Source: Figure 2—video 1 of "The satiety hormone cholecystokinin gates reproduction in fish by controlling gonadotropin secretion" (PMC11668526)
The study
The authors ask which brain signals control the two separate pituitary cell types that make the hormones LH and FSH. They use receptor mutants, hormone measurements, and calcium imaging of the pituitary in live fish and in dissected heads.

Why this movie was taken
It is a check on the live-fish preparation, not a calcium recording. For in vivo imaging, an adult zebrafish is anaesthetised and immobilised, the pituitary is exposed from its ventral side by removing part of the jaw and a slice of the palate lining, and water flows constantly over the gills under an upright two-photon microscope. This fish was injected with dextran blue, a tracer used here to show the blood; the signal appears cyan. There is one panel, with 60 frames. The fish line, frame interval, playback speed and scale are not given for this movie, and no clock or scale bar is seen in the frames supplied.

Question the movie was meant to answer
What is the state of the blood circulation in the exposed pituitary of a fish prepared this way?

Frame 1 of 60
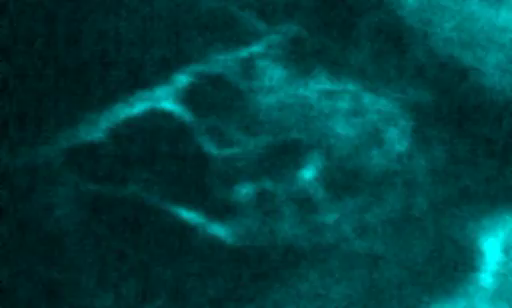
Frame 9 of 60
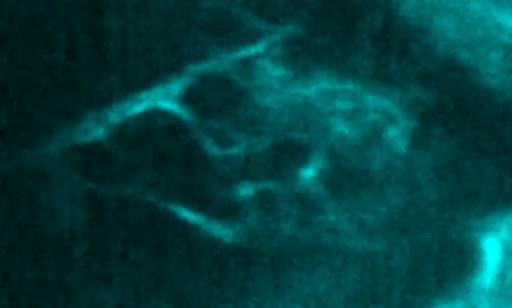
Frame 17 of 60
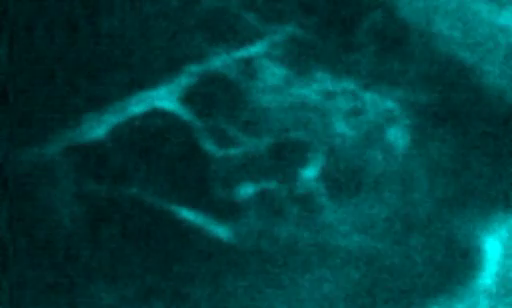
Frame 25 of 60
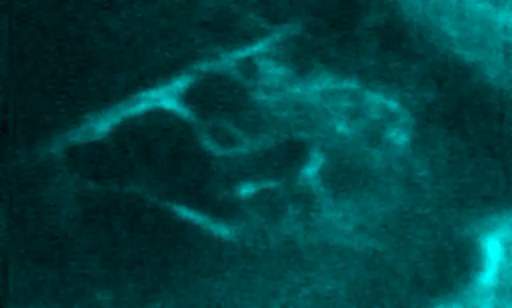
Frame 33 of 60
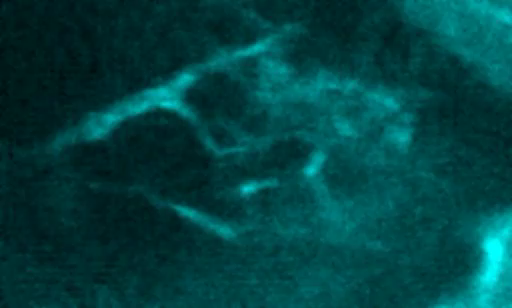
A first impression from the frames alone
Dextran-like haze advances through tissue outside the gland as a directional front and then levels off. Seen: this tissue is nearly as dark as background at the outer end early on. It brightens first toward the gland body and later at the outer end; my earlier notes estimate a rise of about 1.8-fold, and about 2.3-fold at the outer end. The large dark areas of the gland rise only slightly. Inference: tracer escaping from vessels cut during exposure, or filtered from leaky vessels, could spread through tissue fluid in this order. That would mean this preparation has an active extravascular route beside the pituitary, which matters for drug access and for how long the preparation stays healthy. A sloping labelled layer drifting into focus is a serious rival, because some vessels lose contrast while others gain it over the same frames.

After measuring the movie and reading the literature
Blood tracer haze creeps around exposed fish pituitary
In one live zebrafish prepared for pituitary imaging, a haze in the blood-dye channel moves steadily through tissue beside the gland and more than doubles the brightness at the far end; the dye may be spreading outside the vessels, but a slow change of focus could also explain it.

The movie was made to show that blood reaches the pituitary of a live zebrafish whose gland is exposed through the mouth. The first reader saw haze slowly filling tissue beside the gland.

The decisive test, depth over time, cannot be run: the movie is a single plane from one fish, without clock or scale.

The haze itself is real. All 11 of 11 tiles outside the gland rise, by 1.47 to 2.42-fold, while upper background changes 1.03-fold and the dark gland body 1.01-1.13-fold. It starts beside the gland body at right, reaches half-rise at frames 10 to 29 moving left, reaches the lower left near frames 35-38, then climbs the left side at frames 39-48. "Levels off" holds only near the gland body; the outer end and left side are still rising.

What is it? The main rival is a labelled layer drifting into focus, and focus does change: the lower vessel dims and central vessels alter. Against a new structured layer, faint tissue texture persists under the haze in large windows (0.75 and 0.85, nulls no higher than 0.16) and in 10 of 11 tiles. But some tiles pass narrowly, the outermost and most brightened tile fails, and a smooth layer would escape this test. The haze stops steeply at 7 of 11 margin positions, but only 4 of 7 away from the dimming vessel; the gland's lower-left edge also brightens. The pace of structural change tracks the haze in the lower vessel (up to +0.54) but not in two other regions. I put extravascular tracer at about 50%, refocus 32%, a pool of leaked tracer above the tissue 15%.

The front advances at a near-constant 3.4-4.1 pixels per frame. This is unlike diffusion begun at frame 1, but diffusion begun earlier and steady axial drift would both look linear. The source, route and driving force are unseen; effects on drug access or tissue health are untested.

The source paper's in vivo Methods and the passages I read describe blood flow and dissection, with no dextran details and no haze. Figure 2, its supplement and all three supplementary files show nothing on dextran. The two other in vivo movies cannot test it.

Leakage is ordinary: dextran fills mouse marrow interstitium within minutes, and accumulates around the larval zebrafish neurohypophysis. What is left is one example of a directional haze beside an exposed adult fish pituitary, which ten searches did not find in print. I rate it a new case of a known kind. A z-stack before and after, with two dextran sizes, would settle it.

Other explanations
1. A smooth, shallow labelled layer drifting into focus, about 32%. For: vessels change focus over the same frames; lower-vessel change rate correlates +0.54 with the left haze rate; a constant front speed suits constant axial drift; outermost tile loses its texture match; a curved layer can give the curved map. Against: texture persistence in 10 of 11 tiles, which excludes a strongly structured layer but not a smooth one; the other two structure measures do not track the haze (centre 0.17 and -0.64, net -0.18 and -0.13); lateral drift under 1 px while the front already moves, which is weak since axial drift is unmeasured.
2. Tracer pooling in water or mucus above the tissue, giving smooth glow, about 15%. For: smooth additive signal, water flowing through the opened mouth, graded margin at 4 of 11 positions. Against: steep margin steps elsewhere and two-photon sectioning (established knowledge).
3. Display gain or codec drift, under 3%: control regions 0.94-1.03x.
4. Pure diffusion from frame 1 within the favoured account: disfavoured by the linear front, but not with an earlier or moving source.

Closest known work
Nearest opened: PMC8341626 (passages): in mouse bone marrow, injected 70 kDa dextran leaks into the interstitium within about half a minute and fills it by 4 min; such signal is often dismissed as background. Same: blood dextran filling extravascular space under two-photon. Differs: mouse marrow, cells appear as dark outlines, no front passing round an organ. Notably, such dark cell outlines are not seen in this movie.
PMC10229134 (passages): larval zebrafish, 3 and 10 kDa dextrans accumulate around the fenestrated neurohypophysis; cites adult permeability studies. Differs: larvae, no surgery, no moving front.
PMC4206999 (opened): adult zebrafish gonadotrope lines; no match for dextran, vascular or leak.
PMC10931628 (not opened; abstract): dextran transport in perivascular space of mouse brain.
Left as new: only the slow directional haze beside an exposed adult fish pituitary, in one fish; not found in ten searches.

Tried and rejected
Duplicate frames: none. Global gain change: rejected by control regions. Square-root law from frame 1: worse than linear at each level, but a free start time removes the discrimination. Planar tilted layer: R2 0.84 vs 0.96 curved, not decisive. Texture test: strong in large windows, weaker in tiles, 10 of 11 with some narrow passes and failure at the outermost tile; it cannot see a smooth layer or small focus shift, as the visibly changing vessel net still gives 0.89. Focus-timing test: mixed, 6 correlations from -0.64 to +0.54 over 13 windows. My first report gave the drift direction wrongly; it is right and up. First script failed on a missing module.

